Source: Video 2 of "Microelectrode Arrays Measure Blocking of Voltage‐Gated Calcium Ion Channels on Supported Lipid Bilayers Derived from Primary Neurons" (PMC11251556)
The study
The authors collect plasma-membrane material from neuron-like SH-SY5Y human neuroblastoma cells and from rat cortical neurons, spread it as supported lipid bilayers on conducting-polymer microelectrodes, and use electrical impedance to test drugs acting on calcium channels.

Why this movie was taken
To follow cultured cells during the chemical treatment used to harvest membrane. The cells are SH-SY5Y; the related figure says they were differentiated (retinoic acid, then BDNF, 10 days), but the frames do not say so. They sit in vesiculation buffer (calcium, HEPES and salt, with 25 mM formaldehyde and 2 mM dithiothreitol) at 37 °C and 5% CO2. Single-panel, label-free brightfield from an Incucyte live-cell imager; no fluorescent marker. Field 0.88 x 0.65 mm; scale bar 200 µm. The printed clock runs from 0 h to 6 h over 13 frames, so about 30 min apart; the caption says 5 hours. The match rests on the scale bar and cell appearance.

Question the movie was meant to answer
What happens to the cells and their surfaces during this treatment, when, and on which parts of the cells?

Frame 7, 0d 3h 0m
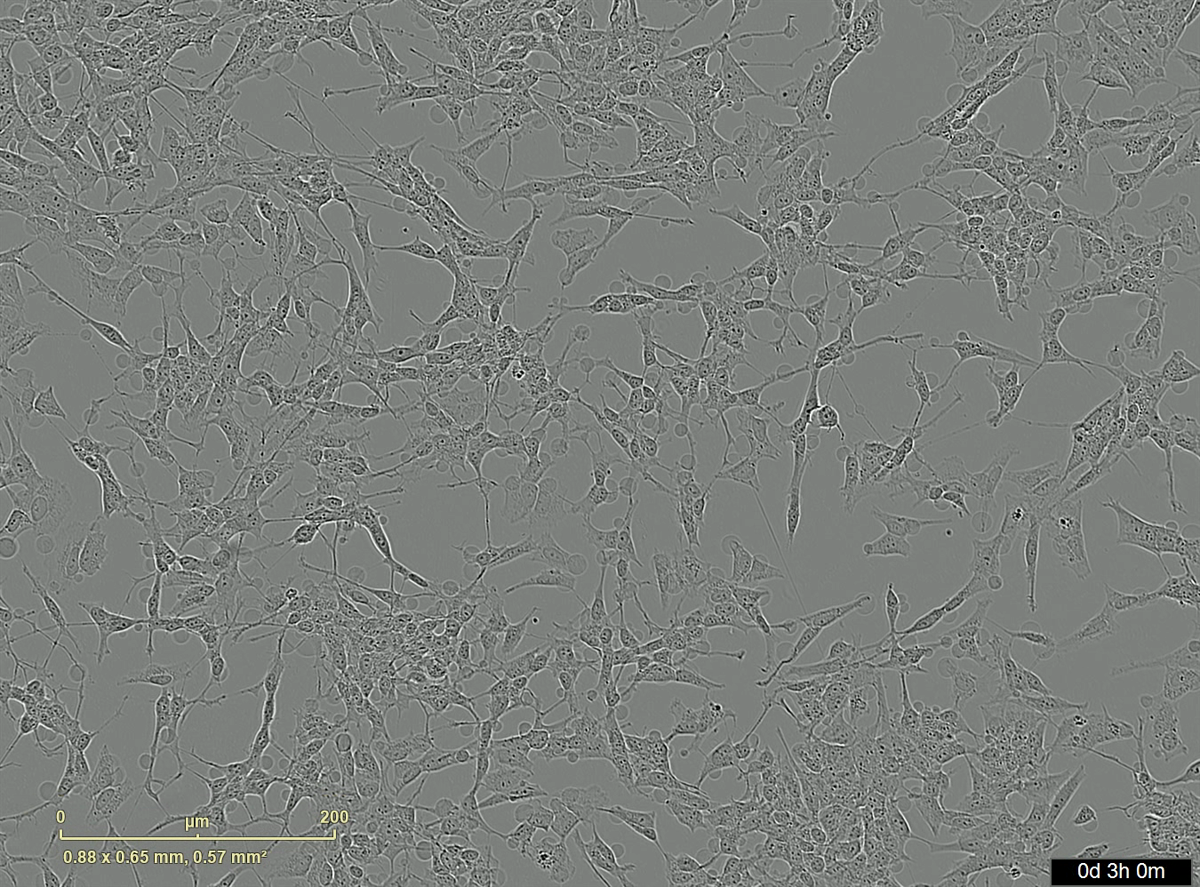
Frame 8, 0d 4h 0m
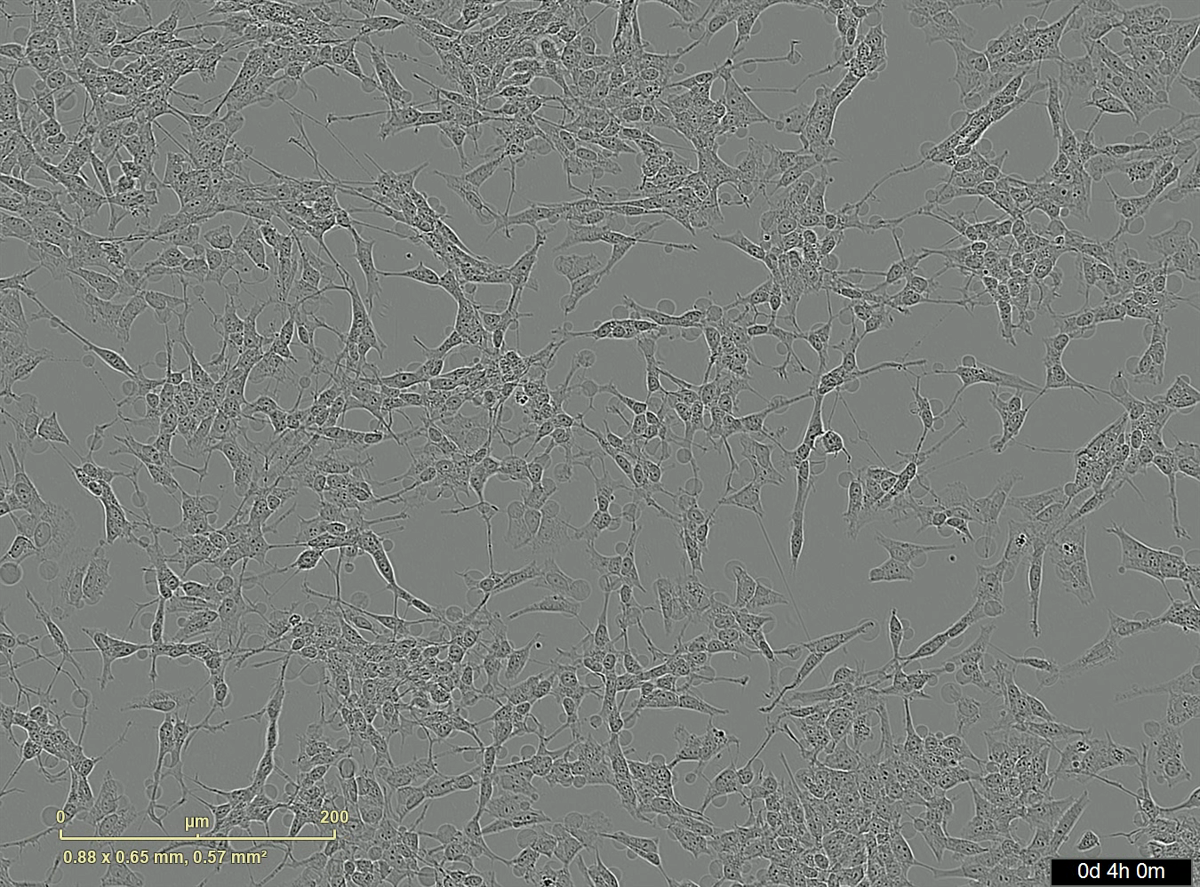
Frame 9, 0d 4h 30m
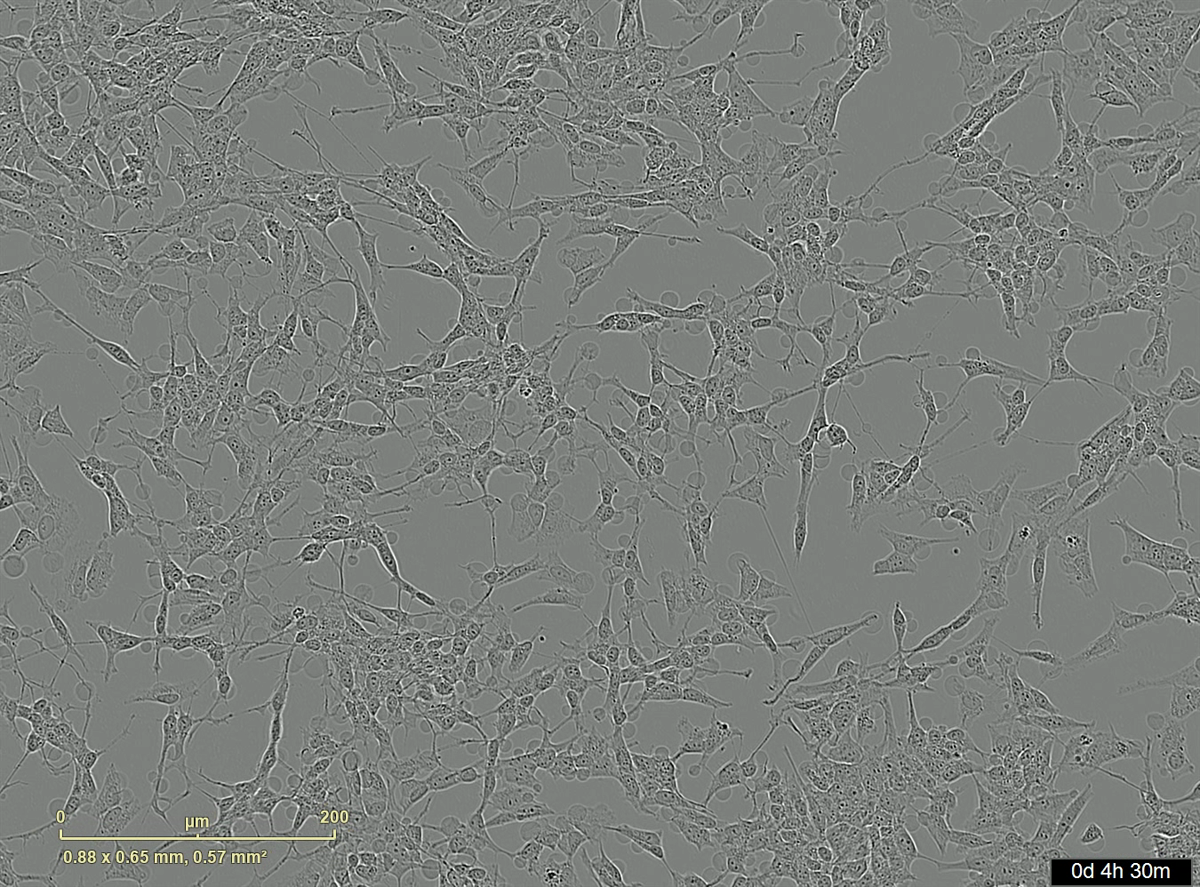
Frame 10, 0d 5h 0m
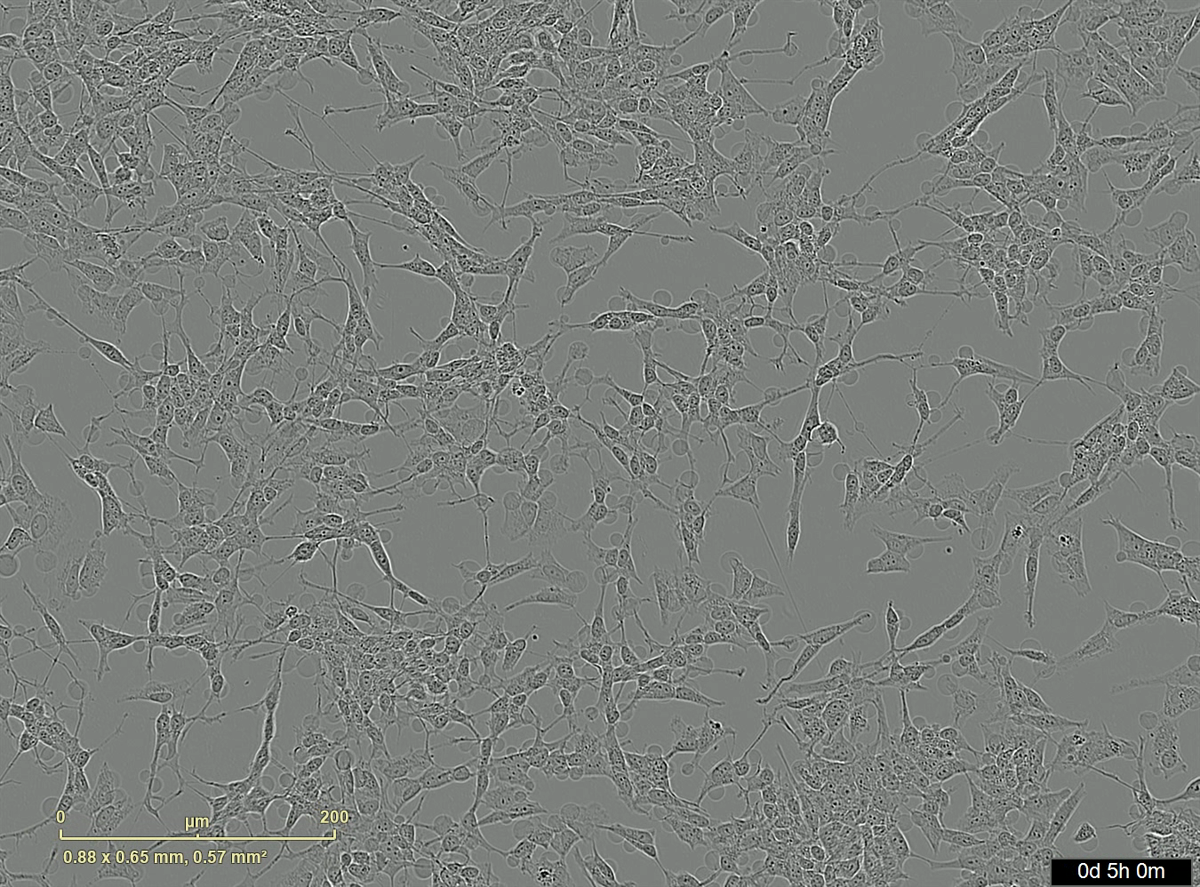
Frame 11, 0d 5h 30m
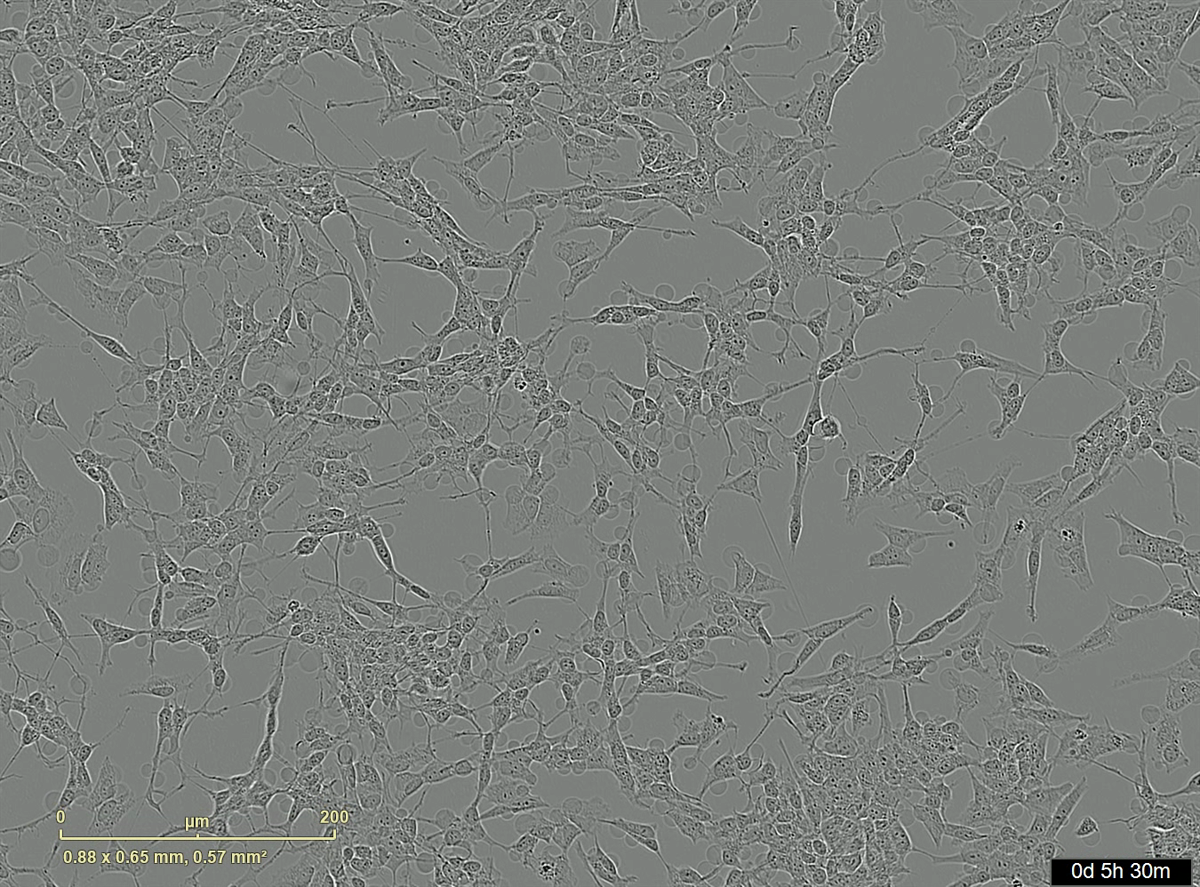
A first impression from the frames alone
One tip bleb shrinks and darkens steadily while its neighbours grow or plateau. Frames: a tip sphere goes from about 8 µm (3 h) to 7, 6, 5 and finally about 4 µm (6 h) without bursting and darkens on the way. Halving the diameter means about an eightfold loss of volume and a fourfold loss of area. Established: at equal tension a smaller bleb has the higher Laplace pressure, so connected compartments can coarsen as small ones drain into larger ones; live-cell blebs usually retract within minutes, not hours. Inference: its neck may still be open, so cytosol and membrane drain into the process. Water loss through a sealed membrane would also concentrate the contents but would leave excess membrane, so a sphere that stays smooth and round would favour an open neck. Small spheres can look dark for optical reasons alone.

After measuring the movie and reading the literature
One membrane blister slowly deflates while neighbours swell
During chemical treatment that makes nerve-like cells blister, one small blister at the end of a thin cell extension swelled to about 8 micrometres and then shrank smoothly to about 4 over three hours, while three nearby blisters grew or levelled off; why it shrank was not tested.

The mechanism could not be tested: there is no membrane dye, cytosolic marker or focal stack, and no tool call remains. What can be shown is the shape change of one bleb.

SH-SY5Y cells in formaldehyde/DTT buffer raise clear balloons, which the paper describes as budding and growing. One does the opposite. After stage jitter is removed, a sphere sits at the end of a thin process. It is absent to 1.5 h, inflates from 5.9 µm at 2 h to 8.1 at 3 h, then falls through 7.0, 5.9, 5.5 and 5.1 to 4.0 µm at 6 h. The first reader's sizes are right; the earlier inflation was left out. Its centre moves at most 1.5 px. Three neighbours 12-19 µm away grow or level off. Frame 12 is slightly softer overall, but the sphere's rim gets stronger, so focus loss is unlikely. Among 27 round objects on clear ground, 3 shrank, 11 held and 13 grew; one of the 3 was not inspected. This is the only strong case.

The darkening is partly optical. At 5.9 µm the sphere is equally dark while inflating and while shrinking. In a simple, uncalibrated simulation, keeping all dry mass should raise rim contrast five- to eightfold; it doubled, so much material probably left. But constant concentration predicts no rise in the rim, and the small late sphere is about 1.2-2.7 times stronger at the rim than growing blebs of like size. It was a dense bleb from the start and may have concentrated further.

The simplest route is an open neck returning cytosol and membrane to the process. It is only a favoured guess. The process does not thicken. A smooth outline is no proof: isolated vesicles can shrink, stay round and hide membrane as internal buds, and many admit dextran. The pressure-coarsening idea does poorly in the one adjacent pair that could be timed: the neighbour on the cell body was smaller than the sphere at 3 h yet grew, and it stopped at 5 h while the sphere went on shrinking. Other small blebs grew too.

The cortical-neuron movie shows no clear second case, but it ends at 3 h 20 min and is textured. The passages read, Fig. 3 and Fig. 6 show only growing blebs and bleb numbers. The nearest opened paper, PMC5751824, shows shrinkage of detached vesicles under imposed osmotic steps. What is left as new is one bleb at a process tip that deflates over three hours amid growing neighbours: a modest exception to the paper's growth statement, with its cause open.

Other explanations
1) Leaky, sealed vesicle losing some solute, partly concentrating, with excess membrane folded inside or shed unresolved: about 30%. For: GPMVs under raised osmolarity shrink, stay spherical and form internal buds, and many admit 10-kDa dextran (PMC5751824), so a smooth outline does not by itself favour an open neck; the sphere's darkness above size-matched growing blebs also fits. Against: an 8-fold volume loss is far beyond their fall to 57%, and neighbours in the same buffer grow.
2) Water loss keeping all dry mass: about 5%. Against: 2.0-fold edge rise where the uncalibrated simulation gives 5-8-fold.
3) Cortex regrowth and active retraction: about 10%. For: this is the usual way live blebs retract (PMC4632591 abstract; PMC10934252). Against: cells are in fixative and DTT, and the change takes hours. No actin label, so untested.
4) Focus change, movement out of plane or replacement: about 5%. Against: nearly fixed centre, continuous sizes, rising edge contrast, sharp neighbours. For: frame 12 is slightly softer overall; no focal stack.
5) Other or unknown: about 5%.
Direct transfer to N1: areas lost and gained are similar (about 156 and 163 µm2, 3-6 h), but N1 starts before the shrinkage and stops at 5 h while the sphere still shrinks. Treated as coincidence.

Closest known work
Nearest opened: PMC5751824: isolated GPMVs shrink under imposed hyperosmotic steps to 57% volume, stay round with internal buds, many admit dextran. Same: a chemically made plasma-membrane sphere shrinks while round. Differs: detached, imposed osmotic change, minutes, smaller loss. Left as new: one still-positioned neurite-tip bleb that inflates, then loses about 8-fold in volume over 3 h without an imposed change while neighbours grow.
PMC10934252 (passages read): GPMV number plateaus after about 4 h; suggests that cortical actin may retract forming blebs in HEK cells. No tracked bleb in the passages read.
PMC10329692 (passages read): SH-SY5Y cells recover from ethanol-induced blebbing after wash-out; different stressor, needs its removal.
PMC13613478 (word search, one preparation passage returned): nothing on shrinkage found.
PMC4632591 (abstract opening only, not opened): live-bleb retraction model.
PMC3211838 (abstract opening only, not opened): nanotube joining two vesicles.

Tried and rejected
The first full ring survey returned nothing and was rerun lighter. Of its 27 shrink hits (a different list from the 27 isolated objects of), 16 were viewed with the target: most were nuclei, texture or fits locking on to inner detail. The survey was not seeded with the target's position and did recover it. Overlay spots that I first took as more shrinkers were mostly growing small blebs. Transfer to N1: fails on timing. Process thickening: not found. My earlier statement that the darkening is mainly a matter of small size is withdrawn: size-matched growing blebs are less dark. Contrast-radius exponents of growing blebs scatter widely (edge -1.86 to +0.4, inner -7.3 to -1.5, against -1.09 and -1.15 for the target), so the exponent alone does not identify a mechanism. Literature searches for bleb competition and tube-linked draining gave no direct match.

